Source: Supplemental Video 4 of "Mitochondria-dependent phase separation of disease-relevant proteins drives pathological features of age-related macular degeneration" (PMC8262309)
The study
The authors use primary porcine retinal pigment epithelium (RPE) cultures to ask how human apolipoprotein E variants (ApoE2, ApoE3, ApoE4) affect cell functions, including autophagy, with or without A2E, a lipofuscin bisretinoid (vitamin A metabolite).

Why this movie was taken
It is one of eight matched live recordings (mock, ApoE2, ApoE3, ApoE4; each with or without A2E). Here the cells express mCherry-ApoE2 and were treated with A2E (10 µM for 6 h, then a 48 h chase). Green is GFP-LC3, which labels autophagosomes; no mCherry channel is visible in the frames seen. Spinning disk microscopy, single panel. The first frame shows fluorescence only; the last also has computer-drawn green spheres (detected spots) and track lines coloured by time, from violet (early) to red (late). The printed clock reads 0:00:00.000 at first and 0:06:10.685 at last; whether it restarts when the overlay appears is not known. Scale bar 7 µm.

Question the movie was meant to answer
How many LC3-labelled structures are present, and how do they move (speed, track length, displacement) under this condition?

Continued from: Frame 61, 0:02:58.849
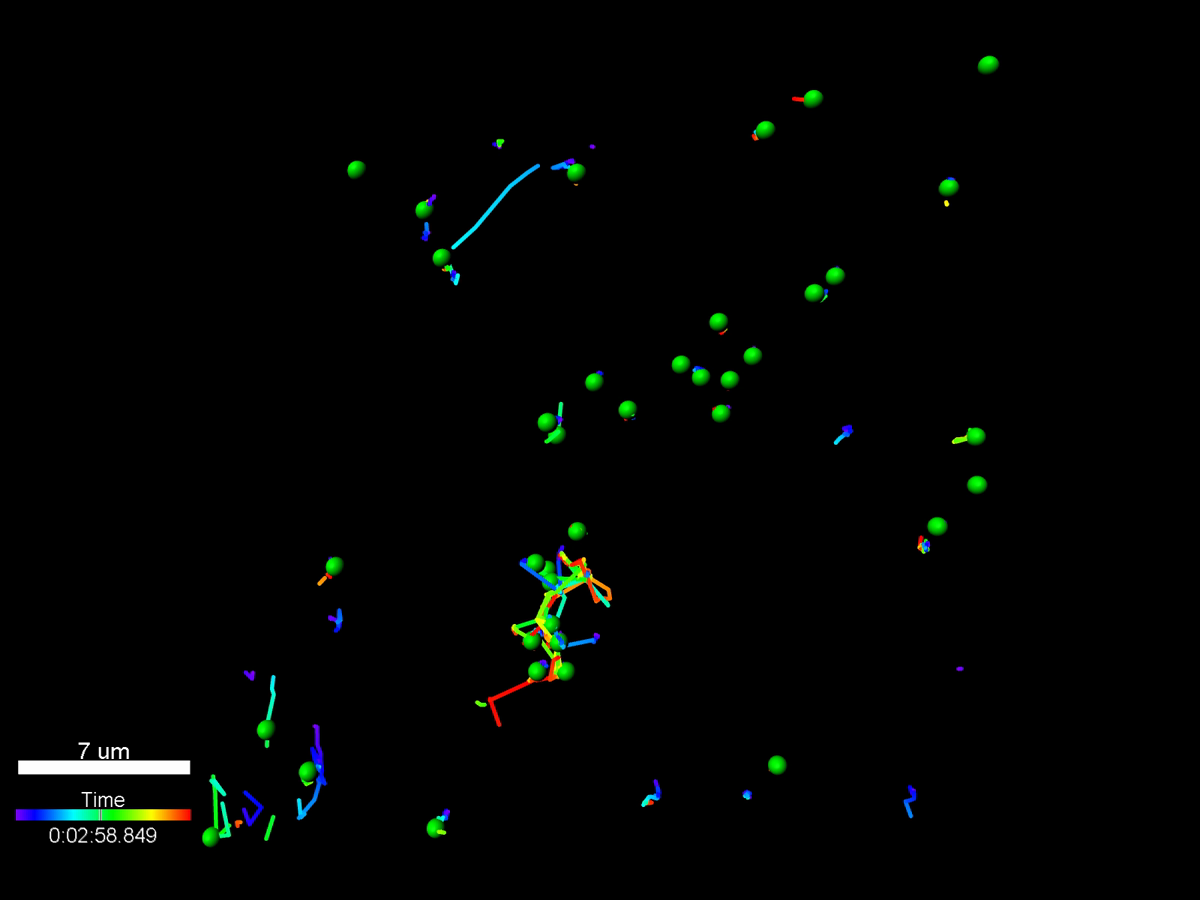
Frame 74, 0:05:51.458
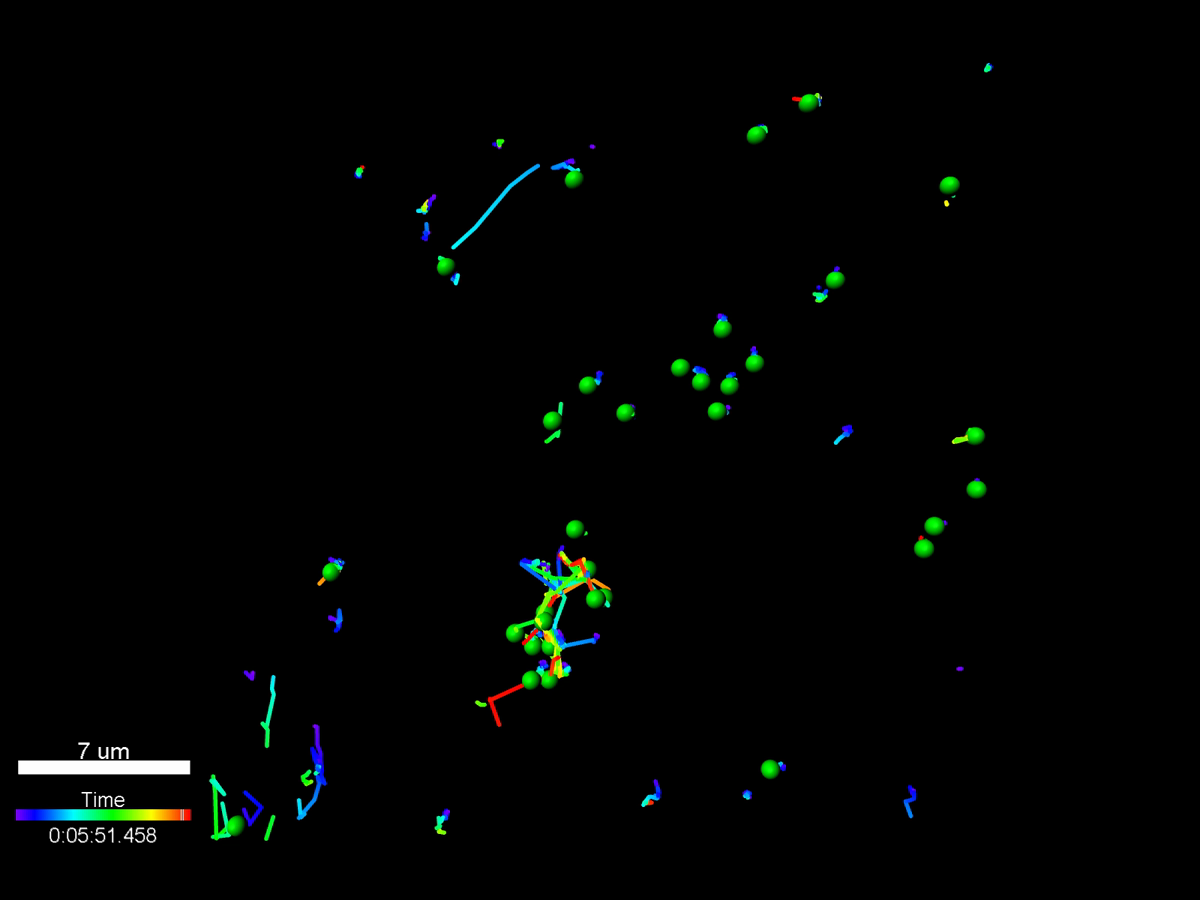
The cell loses LC3 spots from its periphery while both interior hubs persist. Spots fall from about 38 to 33, although the larger cluster gains one or two. At the lower left, where several mobile vesicles had been, all spots are gone by 4:18; one appears near 5:51, with only a short late track. The fluorescence showed faint puncta still there at these times, so part of this loss is dimming below detection, through bleaching, defocus or acid quenching, rather than disappearance. Some losses are reversible: a spot beside the smaller cluster vanishes at 3:52 and returns by 4:58.

No long run is seen here. At the right border a second spot sits about 0.7 µm from a resident one from 3:52 to 4:18, then only one remains. This is the LC3 body that stretched inward in the fluorescence and stayed elongated until about 5:13, so two spots on one long structure are likelier than docking.

The smaller cluster keeps its six members, shifting about 0.2 µm, as tethering plus drift predicts. The larger one's base pair closes from about 1.2 to 0.7 µm, supporting repacking. Its late exit track has yet to be travelled.

One marginal pair is reduced to a single spot by 4:05 and stays so, as in the earlier replay.

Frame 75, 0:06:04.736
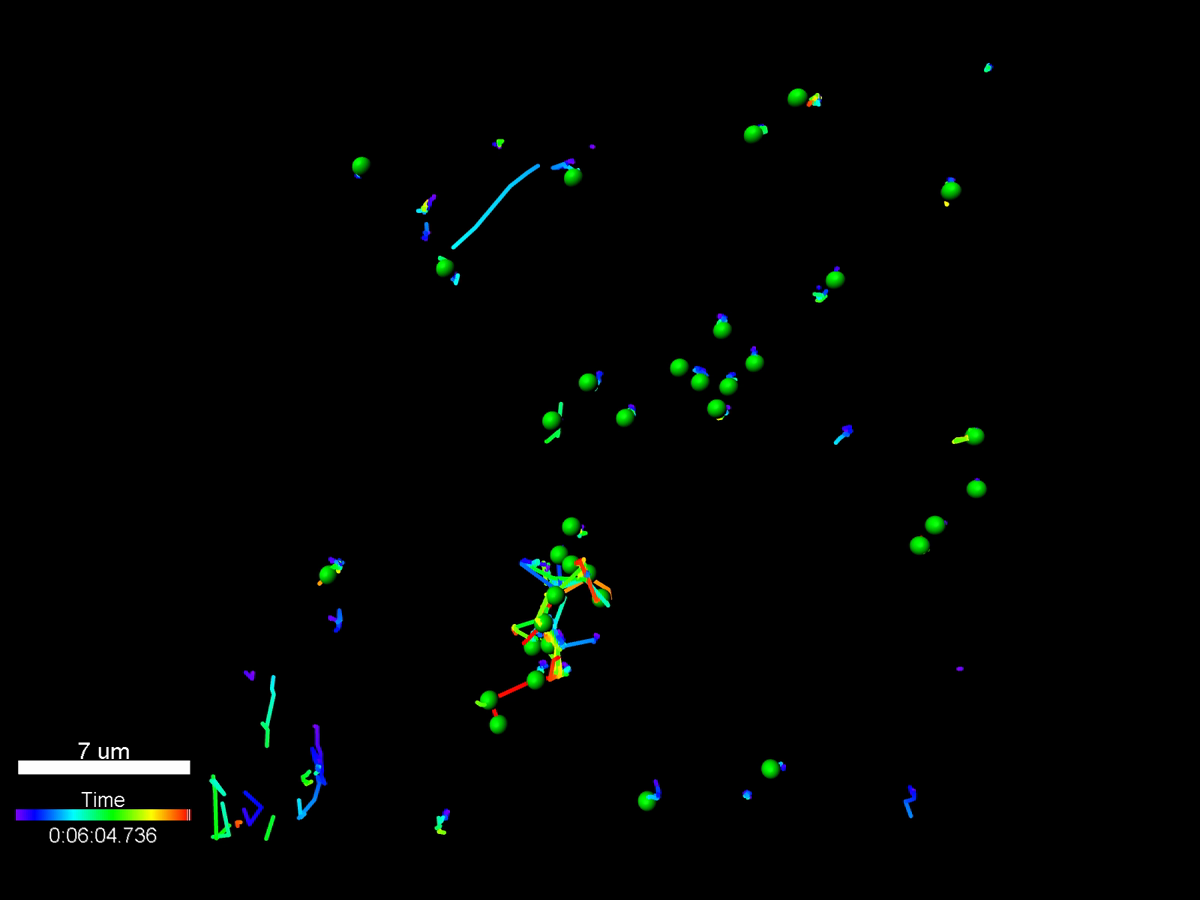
The cell keeps LC3 structures in both hubs to the end of the recording, and the predicted exit from the larger one does not look like one vesicle leaving. Within 13 s one member of the base pair is lost and two spots appear about 2 and 2.4 µm away, at both turning points of the late track and 1 µm apart. One vesicle cannot normally sit at both. The nearer point lies beside an older track, where the fluorescence showed a dim punctum around 3:55–4:26, so a local structure being redetected and mislinked is likely. A real departure past a second vesicle, or one fast vesicle imaged twice in a stack, remains possible.

Peripheral clearance also looks weaker: spots return near the upper left and lower margins, onto tracks already there, while the lower left one is lost again. The total rises from about 33 to 35, so flicker through focus or detection explains part of the earlier fall.

The smaller cluster's six members move only about 0.1 µm, as tethering predicts. Whether A2E or ApoE2 causes this confinement needs the matched recordings.

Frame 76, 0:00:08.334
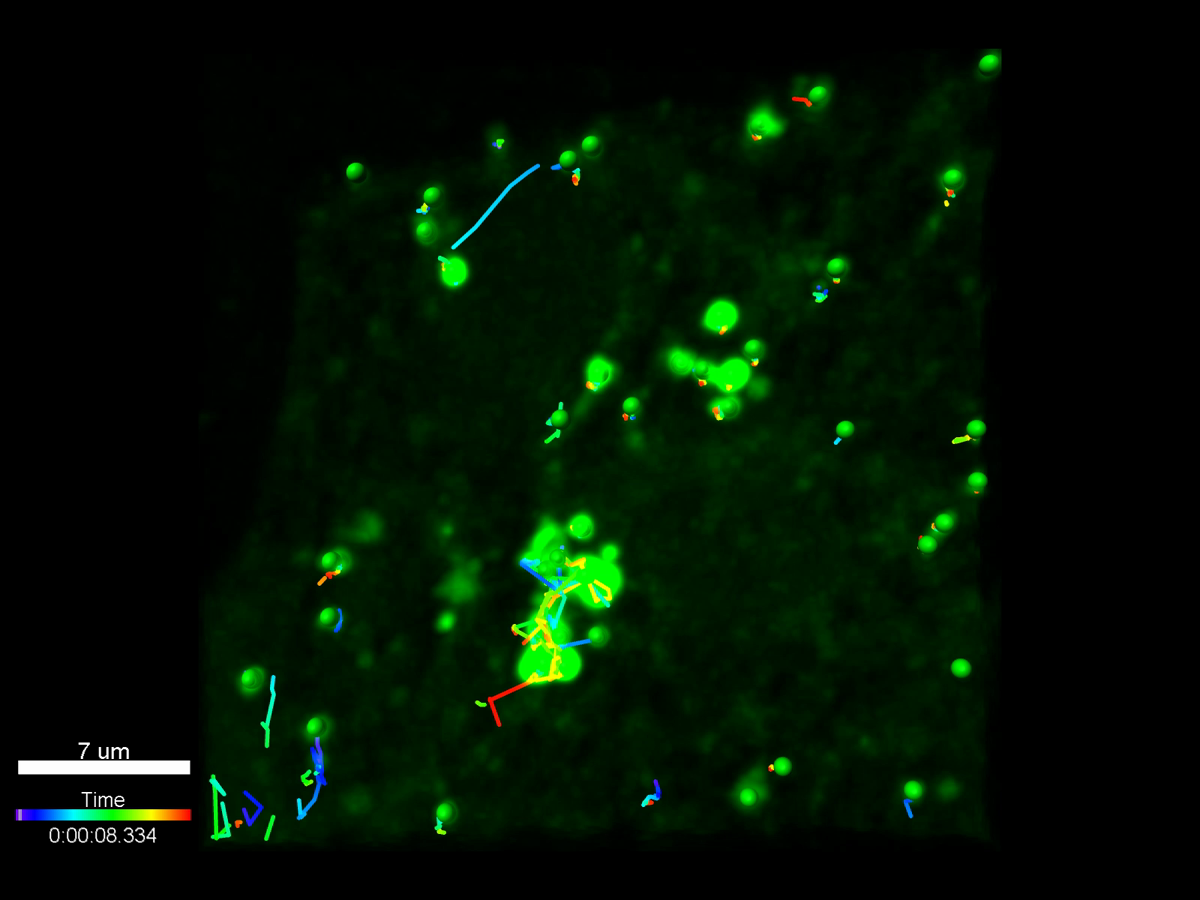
The clock has restarted with LC3 fluorescence, spots and tracks combined, so the cell is back at its opening state, with many LC3 structures. Many spots sit on real puncta, but several dim bodies, including some left of the larger cluster, carry none, so the count misses LC3 structures that are faint or out of focus. The larger cluster's zigzags run across broad saturated bodies, which strengthens the mislinking explanation. The smaller cluster's short tracks stay beside distinct bodies, fitting tethering plus drift.

No punctum is visible along the late exit track at this time, so whatever was detected there arrived, brightened or entered focus later, as the dim punctum at 3:55–4:26 had done. The early pair near the outer end of the curved track is the likely source of its inward-moving vesicle, because that pair was seen to part just before the run.

The fluorescence also stops straight at the right and bottom, so some "margins" I named are image borders, and losses at the lower left may include vesicles leaving the field.

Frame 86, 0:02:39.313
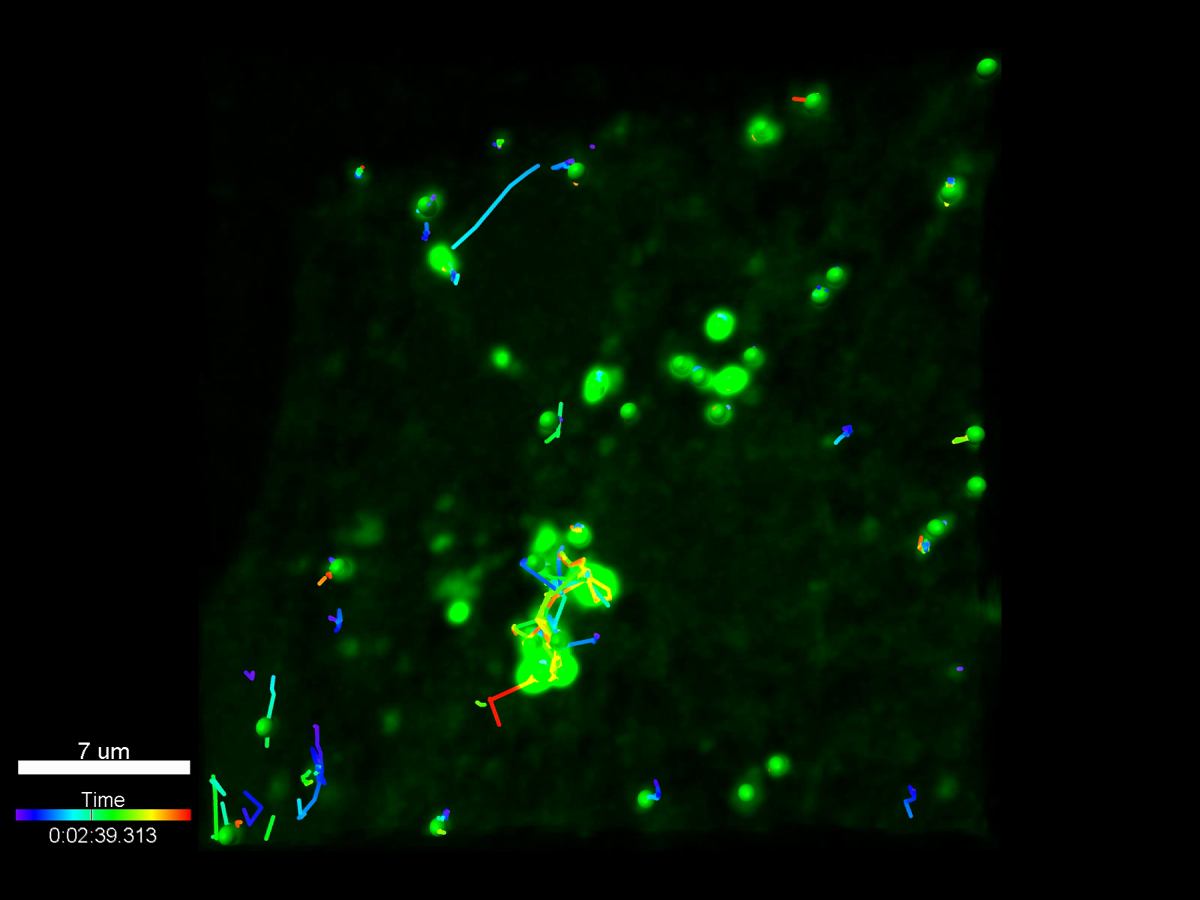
The cell passes one LC3 vesicle along its upper left side while both hubs stay anchored. At 1:54 a spot lies partway along the curved track, supporting one continuous, probably motor-driven run inward. The resident body at the track's inner end is elongated at 2:09, an untracked punctum lies just under 2 µm to its inner side at 2:24, and by 2:39 that punctum is more than 4 µm deeper. The body regains its size, so a vesicle that reached it, paused and moved on explains the sequence best; fusion followed by re-budding, or a second vesicle, cannot be excluded. This punctum has neither spot nor track, so the overlay omits part of the cell's fastest traffic.

Left of the larger cluster, a bright body about 1 µm wide appears between 1:08 and 1:23 and persists, though smaller. That is fast for LC3 recruitment, so arrival or refocusing is likelier. It also carries no spot, so the count omits some bright structures as well as faint ones, and falling spot totals are weak evidence for clearance.

Several peripheral spots are lost with their puncta dim or absent, which fits defocus, exit, bleaching or acid quenching. The smaller cluster shifts together by about 0.3 µm, again fitting tethering plus drift.

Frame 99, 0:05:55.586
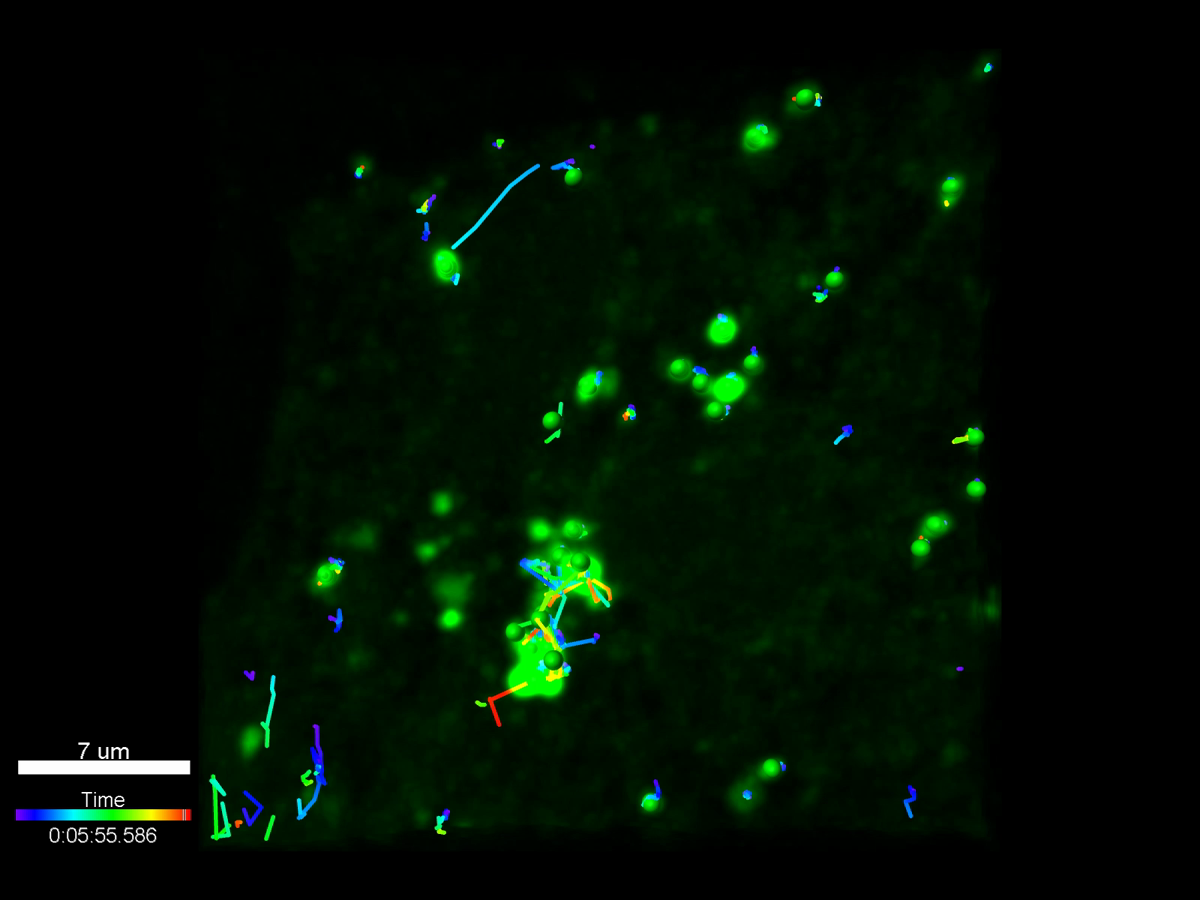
The cell moves the LC3 vesicle onward to its interior in a second run. The free punctum seen at 2:39 has reached the interior punctum almost 4 µm farther on by 2:54, about 0.25 µm/s, in keeping with motor transport. It lies against that punctum to 3:25, moving round its inner side, and is gone by 3:39. Fusion, departure, acid quenching and defocus are all possible. Counting both legs, one vesicle probably crossed about 12 µm with a short pause at a resident body, although separate vesicles could mimic this.

Left of the larger cluster the bright untracked body stays, smaller than before. Nearby, a punctum that arrived by 3:39 keeps its place and brightens mainly after 5:00, perhaps recruiting LC3 or entering focus. The cluster's upper right body narrows and its two-lobed base flattens, supporting repacking within an anchored hub. The smaller cluster shifts together by only about 0.2 µm.

Peripheral puncta fade along with their spots, most strikingly the merged body near the upper left margin, while the body beside it stays bright. Those losses are not mere detection flicker and exceed the cell's general dimming, but acid quenching, LC3 removal and defocus remain indistinguishable.

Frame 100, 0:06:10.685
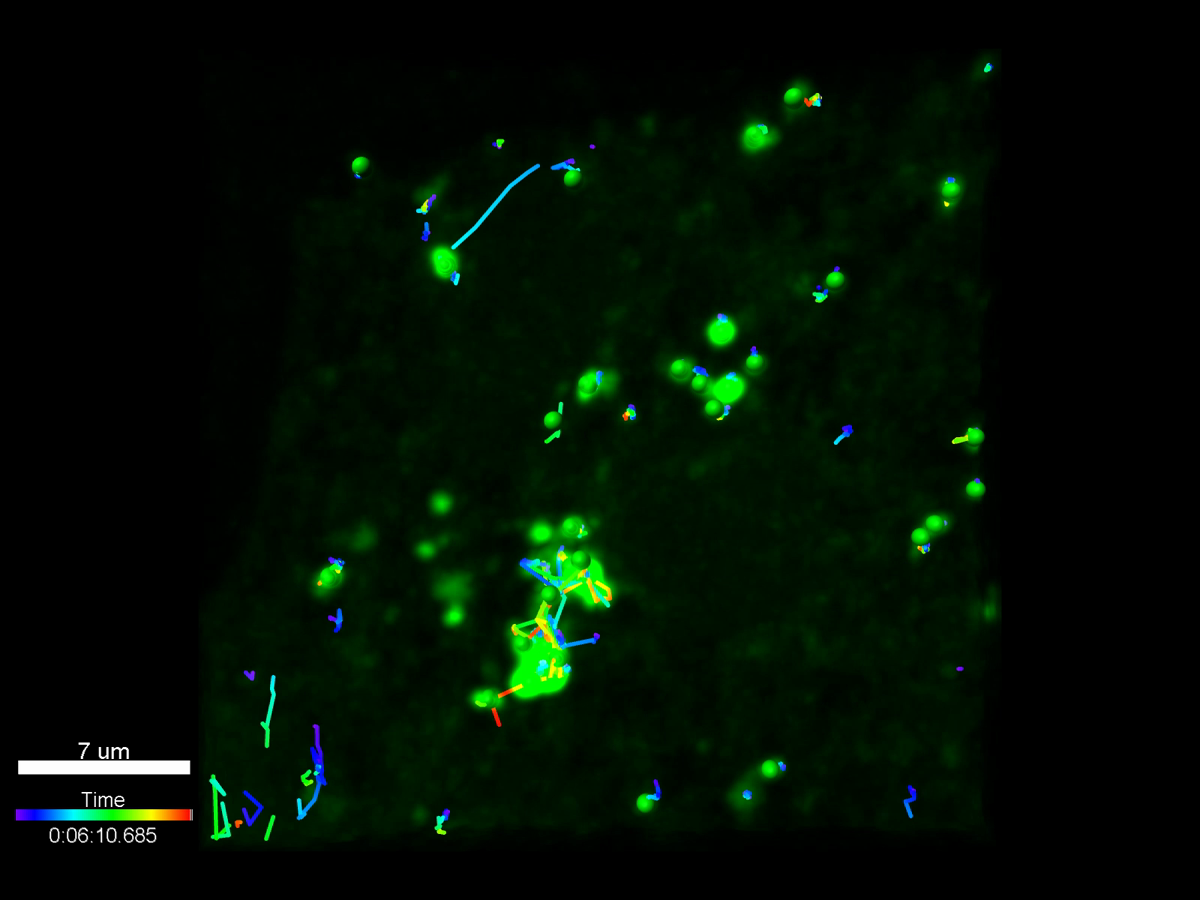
The cell adds one LC3 structure beside the larger hub just as the recording ends, while most others hold their places. A bright punctum, absent at 5:55 and also unseen at 6:00 in the first pass, now lies just under 2 µm from the hub's base, at the first turn of the late track. An exit by motor would need only about 0.2 µm/s, within the range of the vesicle tracked earlier, so departure is plausible. The base stays saturated and keeps its bulk, however, so it need not have lost a member. The punctum also sits on a short mid-recording track, so refocusing or return of a local structure fits too. Its fluorescence shows that the detection at this turn was real, but no punctum or spot marks the outer end, leaving that leg unsupported.

The smaller cluster shifts by only about 0.1 µm, as tethering predicts. At the lower left, a dim untracked punctum vanishes, perhaps by defocus or acid quenching.

Overall, this cell holds dozens of LC3 structures and moves few far, though at least one probably crossed some 12 µm. The matched recordings must show whether ApoE2 preserves traffic after A2E.

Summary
An RPE cell clears worn organelles by enclosing them in LC3-coated autophagosomes, which motors carry along microtubules to lysosomes. At 0:00 this A2E-treated, ApoE2-expressing cell already holds dozens of GFP-LC3 structures: scattered puncta and two interior hubs with bodies up to about 2 µm. The later passes replay one recording of about six minutes. The smaller hub keeps its six-member layout throughout, shifting together by about 0.5 µm, which fits tethering or stalled transport plus drift. The larger hub also stays put, but its upper body elongates and its lobed base flattens. Near the upper left, one vesicle leaves a pair by 1:34 and reaches a resident body by 2:05. A punctum leaves that body's other side by 2:24 and docks against an interior punctum by 2:52, probably the same vesicle on a motor-driven journey of about 12 µm. Beside the resident, two puncta become one by 1:34; the product fades from about 3:40. Other peripheral puncta fade while some appear; acid quenching, LC3 removal, bleaching and defocus cannot be separated. By 6:10 a bright punctum lies beside the larger hub, either departed from it or newly in focus.

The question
Partly answered. Detection marks about 43 LC3 structures at 0:05.494 and about 33–35 near the end. Whole-cell fluorescence falls by about 30% meanwhile, and some bright bodies carry no spot, so the fall does not prove clearance. In the saturated larger hub the count could err either way. Most structures are displaced by less than 1 µm; outside the larger hub the median step is about 0.1 µm per 16 s. Several tracks span 1–3 µm, and one covers about 5 µm at 0.16 µm/s or more. The onward leg ran at nearly 0.3 µm/s but is almost untracked, so long transport is understated, while linking errors in the larger hub overstate speed and length. In the untreated ApoE2 recording and the A2E recording without ApoE2, the median step is nearer 0.2 µm and no comparable saturated hub is seen in the frames viewed. These are single cells with somewhat longer frame intervals, so they cannot show whether A2E slows traffic or ApoE2 preserves it.

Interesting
1. *Hubs hold position while one reshapes.* LC3 compartments may be docked on crowded or immobile lysosomes; in HEK293T cells autolysosomes also gather in the cell centre (PMC8732932). The anchoring is well supported; its cause is a guess. Image LAMP1 and microtubules together with LC3, then depolymerise microtubules or lower their acetylation to see whether the hubs loosen.

2. *Inward transport proceeds in steps.* A vesicle runs, meets a resident body that is briefly enlarged, and a punctum then runs on from its far side. Pausing at a docking site, or fusion followed by re-budding, could explain this. I am confident of both runs, and fairly confident that one vesicle made them. Photoactivate single LC3 vesicles and follow them with faster volumetric imaging.

3. *Two puncta merge, then their product fades.* Beside a neighbour that stays bright, the merged body loses most of its signal in under three minutes. Acid quenching after fusion with a lysosome is an attractive guess, with defocus the main rival. A tandem acid-sensitive and acid-resistant LC3 tag would decide.

4. *Large LC3 bodies may not be ordinary autophagosomes.* At about 2 µm they could be packed autophagosomes, LC3 aggregates or damaged lysosomes coated with LC3; A2E autofluorescence may also contribute. My confidence is low. Image unlabelled A2E-treated cells, use correlative electron microscopy and galectin-3, and test cells whose ATG16L1 cannot support LC3 lipidation on single membranes.

